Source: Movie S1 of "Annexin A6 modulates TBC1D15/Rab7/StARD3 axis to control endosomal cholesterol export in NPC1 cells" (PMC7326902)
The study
The authors ask whether annexin A6 (AnxA6), a membrane-binding protein, affects how cholesterol leaves late endosomes in cells without working NPC1, a protein needed for this export. They use CHO M12, an NPC1-mutant Chinese hamster ovary cell line, and compare cells with and without AnxA6 knockdown.

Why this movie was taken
It is the control of a pair. These CHO M12 cells received non-targeting control siRNA (label: CHO M12 siCtrl), so AnxA6 was not knocked down. They were fed LDL carrying BODIPY-cholesteryl linoleate for 2 h, washed, and filmed alive at 37 °C about 24 h later. The single grey channel is the BODIPY fluorescence; bright spots are vesicles holding LDL-derived BODIPY-cholesterol, which the authors call late endosomes. Nucleus and cell outline are not marked. Confocal time-lapse, one panel, 0.37 s per frame, 200 frames, clock printed from 0 to 73.63 s. No scale bar is shown.

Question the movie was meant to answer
How, and how much, do the labelled late endosomes move over about a minute in these control cells, and where do they lie?

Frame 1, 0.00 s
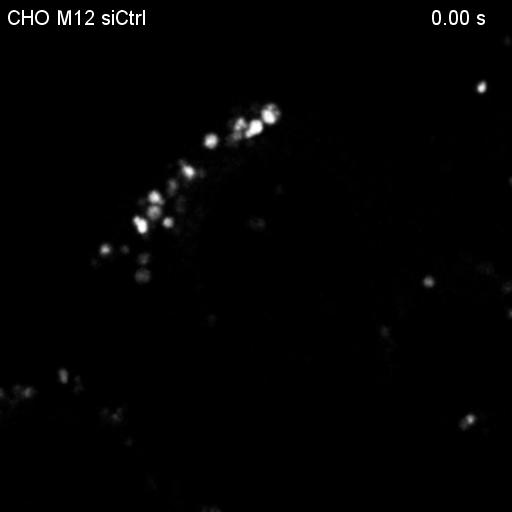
Late endosomes in these CHO M12 cells are still holding LDL-derived BODIPY-cholesterol about a day after a 2 h feed. Normally, cells take up LDL by receptor-mediated endocytosis, acid lipase cleaves its cholesteryl esters in late endosomes and lysosomes, and NPC2 and NPC1 pass the freed cholesterol out toward other membranes. Without working NPC1 that exit is blocked, so the retained label fits the defect, although one frame cannot measure export, nor separate free sterol from uncleaved ester.

Late endosomes also travel: in other cells, dynein carries them along microtubules toward the cell centre and kinesins carry them outward, under Rab7 and Arl8 control. High endosomal cholesterol favours dynein and a perinuclear position (PMC4906411), while NPC1 block also impairs Rab7 activity and late endosome motility (PMC9267071). The movie tests how freely they move while AnxA6 is present.

Most of the brightly loaded endosomes crowd into a curved band, some touching, on one side of a large area almost free of label. A faint diffuse haze lines the band's inner side and stops at that area, so the area is probably the nucleus and the band perinuclear, although neither nucleus nor cell edge is marked. The largest endosome is unevenly filled, perhaps from internal membranes or several vesicles packed together. Other endosomes lie apart, several along curved rows of their own, so they probably belong to neighbouring cells. Dim ones may carry less label or sit out of focus. Motion cannot be judged yet.

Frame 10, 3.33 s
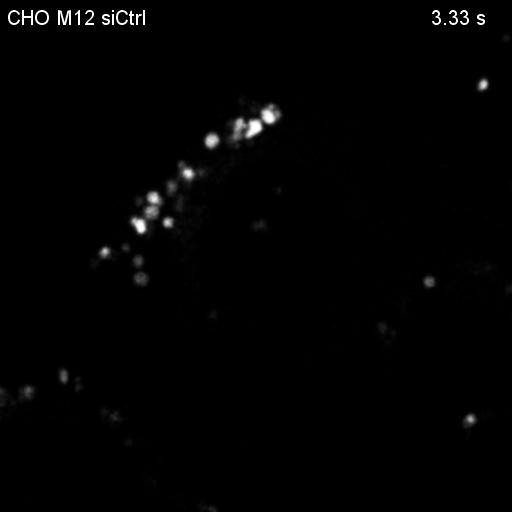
The loaded late endosomes are mostly jostling in place, with no long run visible in these first three seconds. In the upper band, the large endosome and its touching neighbours barely shift. Lower down, several slip by a fraction of their own width, and a small dim one near the band's lower end wobbles back and forth before stepping about half its width outward, away from the label-poor area. An isolated bright endosome elsewhere creeps in a different direction, so stage drift alone cannot explain the motion.

Such confined, reversible movement is probably vesicles held by neighbours, cytoskeleton or membrane contacts, nudged by brief motor pulls and thermal jostling; opposing dynein and kinesin would look similar. Which of these applies cannot be seen here, nor can any role of AnxA6. The dim partner of a distant pair now overlaps its brighter neighbour, which fits rotation, approach or a focus shift and does not show fusion. Three seconds is too short to rule out longer runs.

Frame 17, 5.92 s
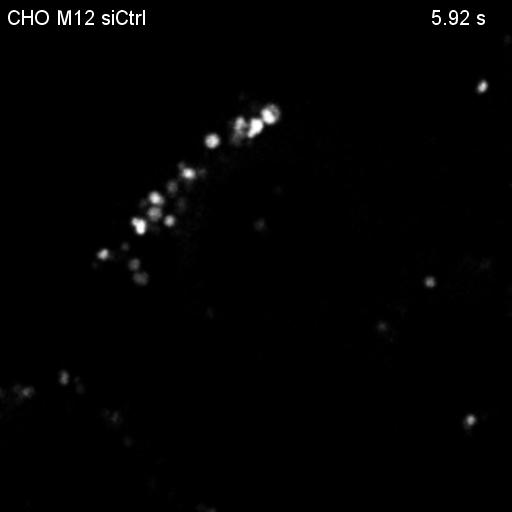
Short-range creep still dominates in the loaded late endosomes, but they now move in small local groups that go different ways. In the middle of the band, two adjacent endosomes and a smaller neighbour edge together toward the label-poor area, while the bright doublet beside them hardly moves. At the lower end, a small dim endosome, probably the one that stepped earlier, slides further outward by more than half its width, skirting a larger dim neighbour that stays put. The bright endosome at the band's outer tip creeps by about a quarter of its width, across the band's end rather than away from the label-poor area.

Opposite motion between close neighbours argues against whole-cell or stage drift. The shared shift of the middle group suggests tethering or a common cytoskeletal or cytoplasmic push; the outward slide could be a weak kinesin pull or slow constrained diffusion, and no marker separates these.

The large endosome in the upper band stays anchored, and its brighter side keeps the same orientation, which favours stable internal structure or packed vesicles over image noise.

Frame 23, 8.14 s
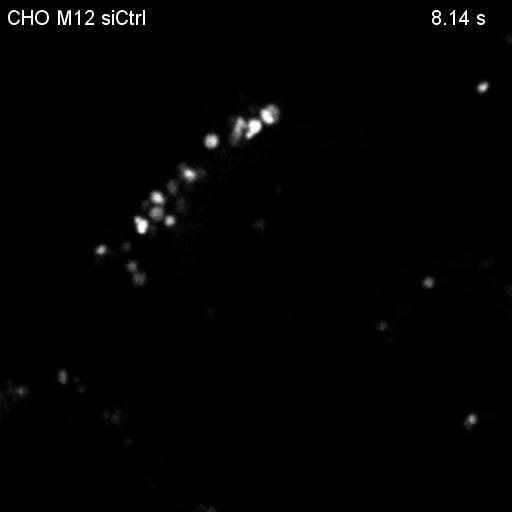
The late endosomes remain confined, but one at the band's outer tip makes a short, directed displacement. After barely moving at first, it shifts by about half its width between roughly 6.7 and 8.1 s, partly away from the label-poor area and partly back along its earlier creep across the band's end. The movement is spread over more than a second, so a weak motor pull, elastic recoil of a tether or constrained diffusion could each produce it.

In mid-band, the bright doublet that had hardly moved now creeps toward the label-poor area with the two endosomes beside it, while the smaller neighbour on their inner side stays still. Membership of this moving group has therefore changed, which favours shifting local forces or loose contacts over a fixed tether. The two dim endosomes at the lower end now edge outward together, including the larger one that earlier stayed put.

The large upper endosome remains anchored. The patchy pair beside it now looks like one elongated body, through overlap, reorientation or focus; fusion is not shown.

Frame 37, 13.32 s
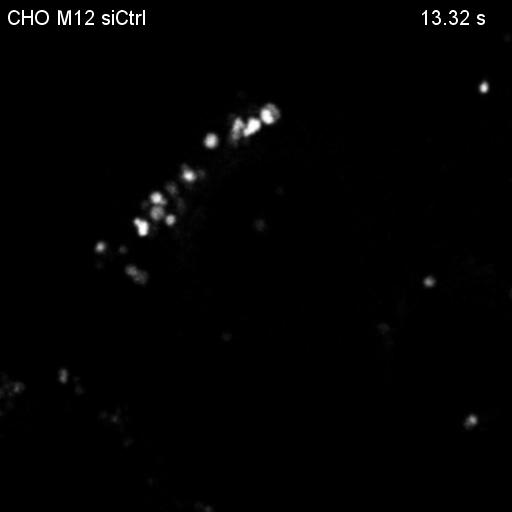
One faintly loaded late endosome, well apart from the band and on the side toward its lower end, makes the first clearly longer run of the movie. It stays near its 8.14 s position until about 8.5 s, then covers about three of its own widths by roughly 10 s, heading farther from the band, and pauses almost in place until 13.32 s. A fast, one-way move followed by a stop fits a motor pull along a microtubule better than diffusion, but without a marked cell centre it cannot be called dynein or kinesin transport. It is dim but stays visible through the run.

The crowded band stays confined: the large upper endosome is still anchored and the earlier mid-band creep has largely stalled, which suggests transient nudges. At the lower end, the smaller of the two dim endosomes settles against the larger one early in the interval, and they remain distinguishable, so this is contact or overlap, not shown fusion. The endosome at the outer tip has not sprung back.

So some late endosomes here can travel while most do not, perhaps because crowding or contacts hold the band.

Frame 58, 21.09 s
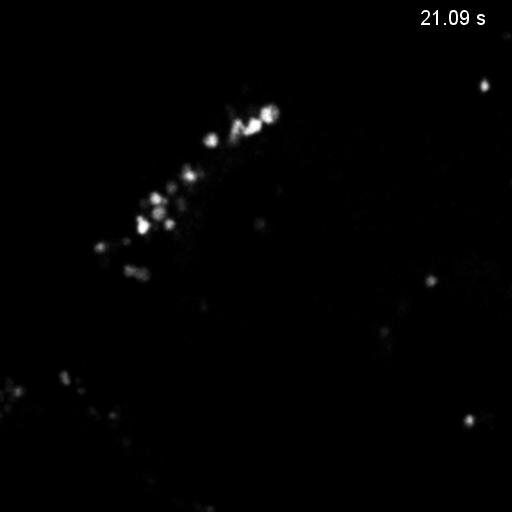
The most mobile late endosome now reverses. The faintly loaded one that ran away from the band and paused stays near its stopping point until about 16.5 s, then travels roughly four of its own widths back toward the band by 21.09 s. Run, pause and return fit bidirectional microtubule transport, probably with dynein and kinesin alternating, though cytoplasmic flow or another nearby track could contribute. Neither direction can be assigned to a motor without a marked cell centre.

Within the band, a small dim endosome near the lower end creeps about one width toward the bright doublet. The inner small endosome of the middle cluster slides up to half its width toward the band's lower end, while the doublet shifts slightly the other way, again arguing for local forces. The two touching dim endosomes pivot into a more side-by-side alignment without merging visibly. The large upper endosome remains anchored, so mobility still differs sharply among endosomes.

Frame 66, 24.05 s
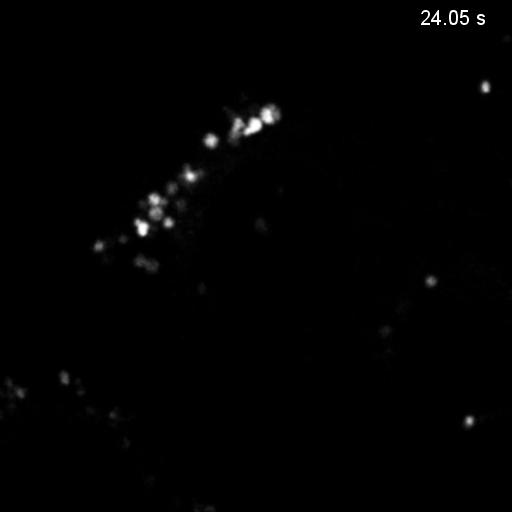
The two touching dim late endosomes at the band's lower end now travel as a pair, about one and a half vesicle widths back toward the band, reversing their earlier outward creep. The inner one shifts first, opening a slight gap by about 22.2 s. Its partner then follows, and they close up again while still moving. The brief gap shows two separate vesicles, which weighs against fusion. Their staggered movement fits a loose tether with a motor pulling on one member, or two motor-driven vesicles sharing a track; a local cytoplasmic push is less likely because nearby endosomes shift much less.

The faint long-range traveller continues its return by nearly two widths until about 22.9 s, then stops. This second run-and-pause supports intermittent motor transport, though its motor remains unassigned. The small dim endosome near the doublet slips roughly half a width back outward, while the large upper endosome stays anchored. Endosomes in the lower region are therefore not permanently immobilised, despite their cholesterol label.

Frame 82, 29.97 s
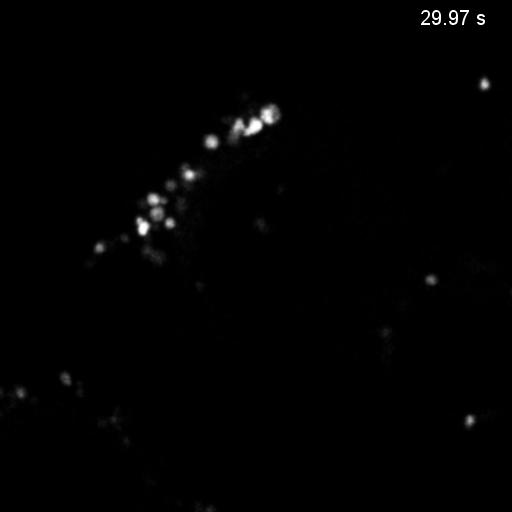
The touching pair of dim late endosomes at the band's lower end keeps travelling toward the bright doublet. Most of the movement comes before about 27 s; the outer, smaller member covers about one and a half vesicle widths over the interval and the inner one about one, and both nearly stall by 29.97 s. The outer member travels farther and so swings ahead, turning the pair toward the doublet. Earlier the inner one moved first, so a single motor-driven vesicle towing a passive partner now looks less likely. Motors acting on both along a shared track, or a moving cytoskeletal or membrane attachment, fit better. Both fade, probably by drifting out of focus, so fading is not evidence of label loss.

Their neighbours move only a fraction of a width, and the large upper endosome stays anchored, so the movement is again local rather than a shift of the whole cell. The faint traveller makes no new run: it stays within about half its width of its last stopping place for the whole interval. So long a rest after two fast runs fits a vesicle that has detached from its track or met opposing motors.

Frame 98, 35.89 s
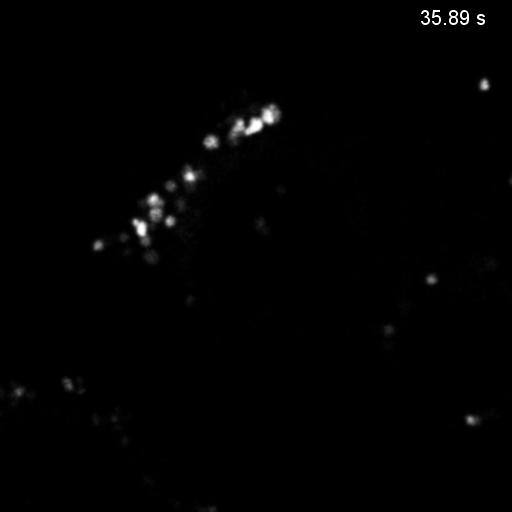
The travelling pair of dim late endosomes at the band's lower end now comes apart: the smaller, leading one moves about one of its own widths to the bright doublet, and by 35.89 s it touches or overlaps it. Its larger partner shifts only about two thirds of a width, mostly before 33 s, leaving a narrow gap. Their earlier joint travel therefore did not depend on a permanent tight link; a loose contact or separate motors on nearby tracks fits better. The smaller endosome also brightens, probably by returning to focus, and nothing shows fusion or cholesterol transfer.

Farther out, the very dim traveller ends its rest and creeps about two widths away from the band in small advances with a brief pause. This is much slower than its earlier runs. Intermittent motor pulls could do this, but so could loosely constrained diffusion.

In a distant group, probably in a neighbouring cell, a bright two-lobed endosome that had hardly moved begins to slide, by about half its width after 33 s. The doublet shifts slightly while the large upper endosome stays anchored. The lower endosomes thus keep exchanging neighbours while the upper group remains nearly fixed.

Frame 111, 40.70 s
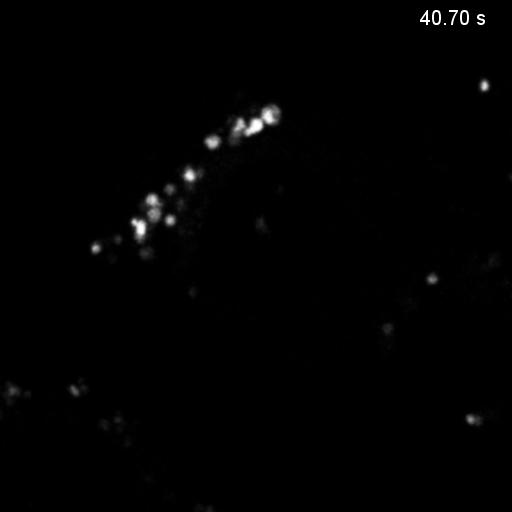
The late endosomes at the band's lower end keep moving by short, independent steps. The small one that had reached the bright doublet presses further against it, so their outlines now largely blend. This is tight contact or overlap; fusion would need proof that contents or membrane are shared. Its larger dim partner follows slowly by about half a width.

Near the outer tip, the bright endosome and a dim neighbour both shift outward, mostly before 38.5 s, then hold. The dim one goes farther, so they are probably driven separately, although a shared local push could contribute.

The very dim traveller that was creeping away from the band drifts on until about 39 s, then returns by well over one width, mostly between 39.96 and 40.70 s. This rapid reversal favours a motor pull.

In the distant group, the bright two-lobed endosome slides on by almost another width in the same direction and comes alongside two faint neighbours, while an endosome farther along the row barely moves. Such slow, one-way travel of a single vesicle fits a weakly pulling motor better than drift of its cell. The large upper endosome remains anchored.

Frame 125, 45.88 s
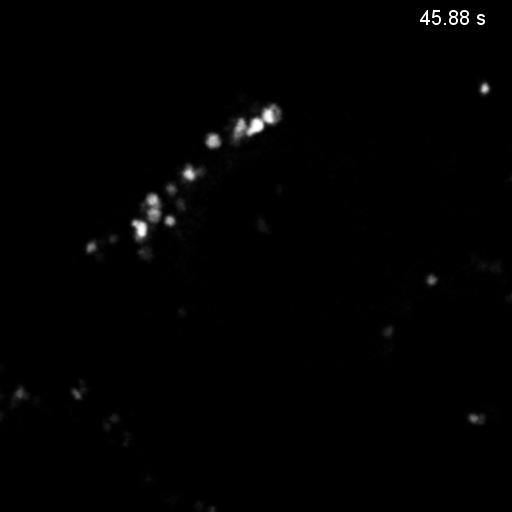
Three late endosomes at the band's outer tip now move outward almost in step. The bright one and its dim neighbour hold still until about 43.3 s, then shift by similar distances, a little under half the bright one's width, and are still moving at 45.88 s. A fainter third drifts little at first, then also moves off, covering just over one width in all. Their shared start and direction weaken my earlier suggestion of separate drives. A common local pull or push, such as motors on one track, a sliding microtubule or protrusive cytoplasm, fits better, and nearby band members barely move.

The very dim endosome, whose return I noted at 40.70 s, reverses again. It runs about two widths away from the band, mostly before 42.6 s, then slows and stops by about 44 s. This repeated fast-run, reversal and pause strengthens the case for bidirectional motor transport, with the motors unidentified.

The doublet with its attached endosome, and the large upper endosome, remain confined.

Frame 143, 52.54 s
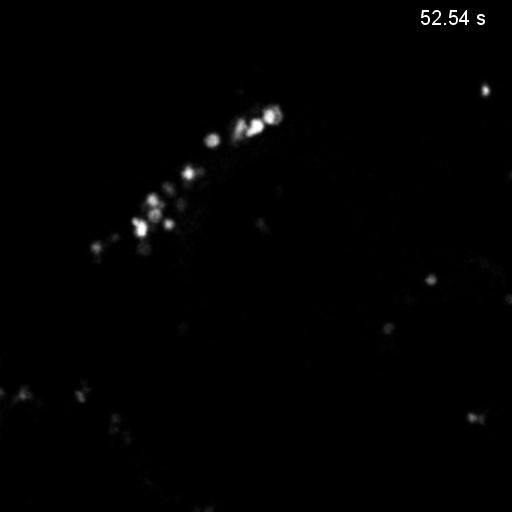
The late endosomes at the band's outer tip give up their shared outward movement. The bright one creeps back toward the band by nearly half its width, spread over the whole interval. Its dim neighbour returns much less, and the faint third does not follow. I leaned too far toward a common drive at 45.88 s: a brief shared push is still possible, but they are not rigidly coupled. Slow return fits elastic recoil of a tether or a weak opposing motor.

The very dim endosome waits until about 49 s, then travels about two widths farther from the band by 52.54 s. This further pause and run supports intermittent motor transport, though faintness still limits tracking.

In the lower band, the larger dim endosome edges toward the bright doublet, while the inner small endosome slips about a third of its width toward the band's lower end. Opposite local movements continue beside a nearly fixed upper group, so loaded endosomes remain individually mobile but mostly confined.

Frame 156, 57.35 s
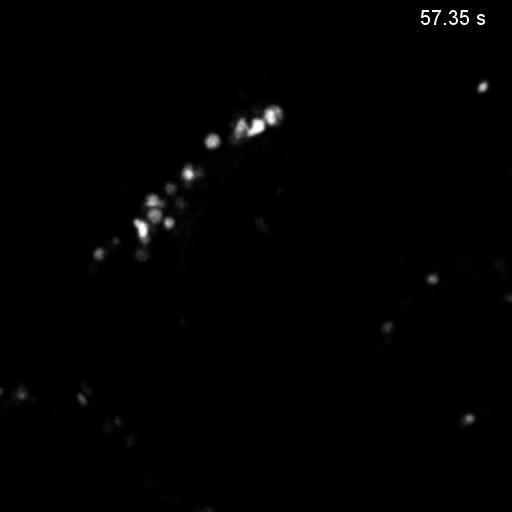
The late endosomes at the band's lower end now shift as a loose group, mostly after about 55 s. The bright endosome at the outer tip moves roughly three quarters of its width, across the band's end rather than toward the probable nucleus, and its dim neighbour follows less far. The larger dim endosome beside the doublet moves about half a width away from it, in nearly the same direction. The middle cluster barely moves and the upper group stays fixed, so displacement falls off along the band. Such a graded, nearly synchronous shift probably reflects local flow or a deforming cytoskeletal support, although separate motor pulls remain possible.

The bright doublet also lengthens on that side. A small endosome pressed against it may be sliding or turning into view; membrane stretching cannot be excluded.

The very dim traveller edges on by less than half a width and pauses, then creeps back by about one width near the end. In a distant pair, the dim partner disappears as a separate spot between 53.3 and 54.0 s, through overlap or loss of focus; fusion is not shown.

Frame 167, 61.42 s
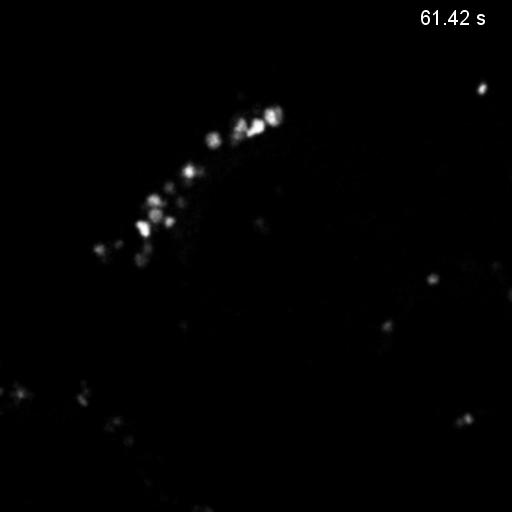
The small late endosome pressed against the bright doublet now peels away, which shows that it had remained a separate vesicle. It reappears as a distinct spot by about 59.2 s, then slides roughly one of its own widths from the doublet and comes up against its larger dim partner, which itself backs off by about half a width. The doublet shortens as this happens, so its elongation at 57.35 s was most likely this endosome sliding along it, not membrane stretching. Reversible contact fits a loose tether or brief docking overcome by a motor pull, though the movie cannot say whether any cholesterol was exchanged.

At the outer tip, the bright endosome drifts slightly away from the middle of the band, then moves back after 59.2 s, while its dim neighbour shifts the opposite way overall. This weakens the shared local flow I proposed at 57.35 s. In a distant group, one endosome resolves into two, by separation or refocusing. The very dim traveller goes on toward the band by about half a width until 58.1 s, then gives back about one width by 59.6 s and stays there, so it makes no net run. The upper group stays fixed.

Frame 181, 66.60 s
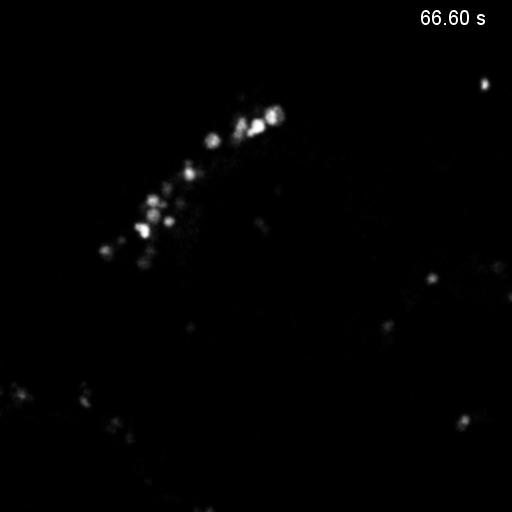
The very dim late endosome far from the band changes direction again. It moves about one width back toward the band until roughly 63.3 s, then turns and covers nearly two widths on a more sideways course, still moving at 66.60 s. Its return does not retrace the same line, so alternating motors on a single track would not explain the whole path. A switch between tracks or a moving microtubule fits better.

At the outer tip, the bright endosome shifts half its width toward the band, mostly between 62.2 and 63.3 s. The two touching dim endosomes near the doublet drift together, more slowly but also by about half a width, farther from it. Their directions partly agree but their timing differs, so separate pulls or loose coupling fit better than one shared push.

A distant pair pivots and draws closer until its members overlap; fusion is not shown. The upper group stays anchored.

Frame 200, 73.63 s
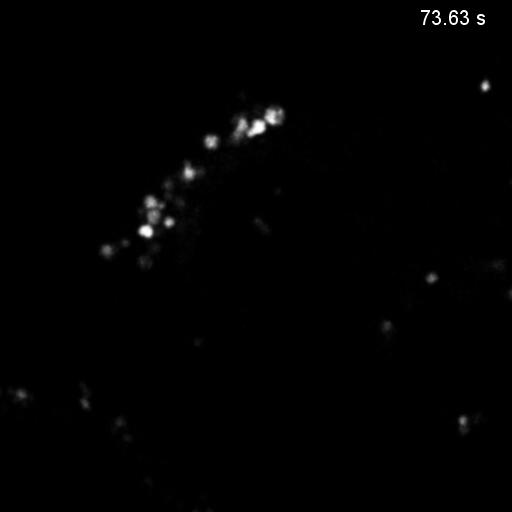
The late endosomes finish the movie as they began: most loaded ones are confined while a few move. The very dim one far from the band completes its sideways run by about 67.7 s and jitters until about 71 s. It then moves farther from the band by just over one of its own widths, more than half of that after 72.5 s. Another pause and start supports intermittent motor transport along microtubules, with the motor still unassigned.

In the lower band, the bright doublet becomes compact late in the interval as its lobes come to overlap. Pivoting or a focus shift would explain this, and fusion is not shown. Beside it, the smaller of the two touching dim endosomes slips about half its width toward the label-poor side while its partner stays, so their contact loosens again. The outer-tip endosome barely moves as its dim neighbour edges toward the doublet, fitting separate local forces.

The upper group remains essentially anchored throughout. Over these 74 s, therefore, cholesterol-loaded endosomes keep some motility in these control cells, but any AnxA6 effect requires the knockdown movie.

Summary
In NPC1-mutant cells, cholesterol from LDL should be trapped in late endosomes, and the BODIPY label still held there after about a day fits this. Most loaded endosomes sat in a curved band on one side of a round, label-free area edged by faint haze, probably the nucleus, and jostled within about their own width. The upper group stayed nearly fixed, with the largest endosome drifting only about a quarter of its width in 74 s.

The lower band was livelier. Two dim endosomes came into contact by 13 s, travelled together toward a bright doublet (about 21–28 s), separated by 36 s, then met again by 61 s. The outer-tip endosome shifted by about half its width at a time (7–8 s, 43–46 s) and partly returned.

A single very dim endosome, which can be followed from start to end, ran, paused and reversed from 8 to 23 s, rested for about 10 s, and moved on and off again after 33 s. Intermittent pulls by microtubule motors on loosely held vesicles would explain this, but neither motors nor tethers were marked. No fusion or cholesterol transfer was shown.

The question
The movie answers this largely. Of 20 endosomes that could be followed almost throughout, 19 ended within one width of where they began, typically less than half a width away. A minority went farther: the lower dim pair by about two to four widths (13.32 versus 35.89 s), the dim traveller by about two to four widths per main run (8.5–10, 16.5–21, 49–52 s), and one distant endosome by more than three widths, slowly and one way, mostly after 33 s.

Most bright ones lay in the one-sided, probably perinuclear band. Many others line similar dark, rounded areas, so they probably lie beside the nuclei of neighbouring cells. Cell edges and speeds in micrometres stay unresolved.

In the companion knockdown movie, the same tracking gave about twice the typical displacement over 10 s, without a stage drift to explain it. That is one field per condition with no scale bar, so it suggests but does not prove that AnxA6 restrains movement. Other work attributes this to AnxA6 bringing in TBC1D15, which inactivates Rab7 (PMC6923141); this movie reports neither protein.

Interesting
First, isolation did not guarantee movement. Two lone endosomes far from the band shifted less than their own width between 0.00 and 73.63 s, so crowding, which I suggested earlier, cannot be the only restraint. Poor motor engagement, for example from low Rab7 activity, could hold them. Contacts with the ER are a weaker candidate, because they are reported to be few in NPC1-mutant cells (PMC6923141). The observation is firm, the cause speculative; contact-site markers, an active-Rab7 probe and brief nocodazole treatment would test it.

Second, the fastest runs came from a very dim endosome. Lower cholesterol load might favour transport, but dimness could equally mean small size or poor focus, and a moderately bright distant endosome also travelled, more slowly. Confidence is low. Fast volumetric tracking, with load measured per vesicle, would test it.

Third, the lower endosomes repeatedly touched, moved together and separated (22–36 s, 57–61 s). Such encounters could allow brief content or sterol exchange, or be mere crowding on shared tracks. I am fairly sure they stayed distinct, but unsure that they truly touched. Super-resolution imaging with two-colour cargo or photoactivated sterol would distinguish these.

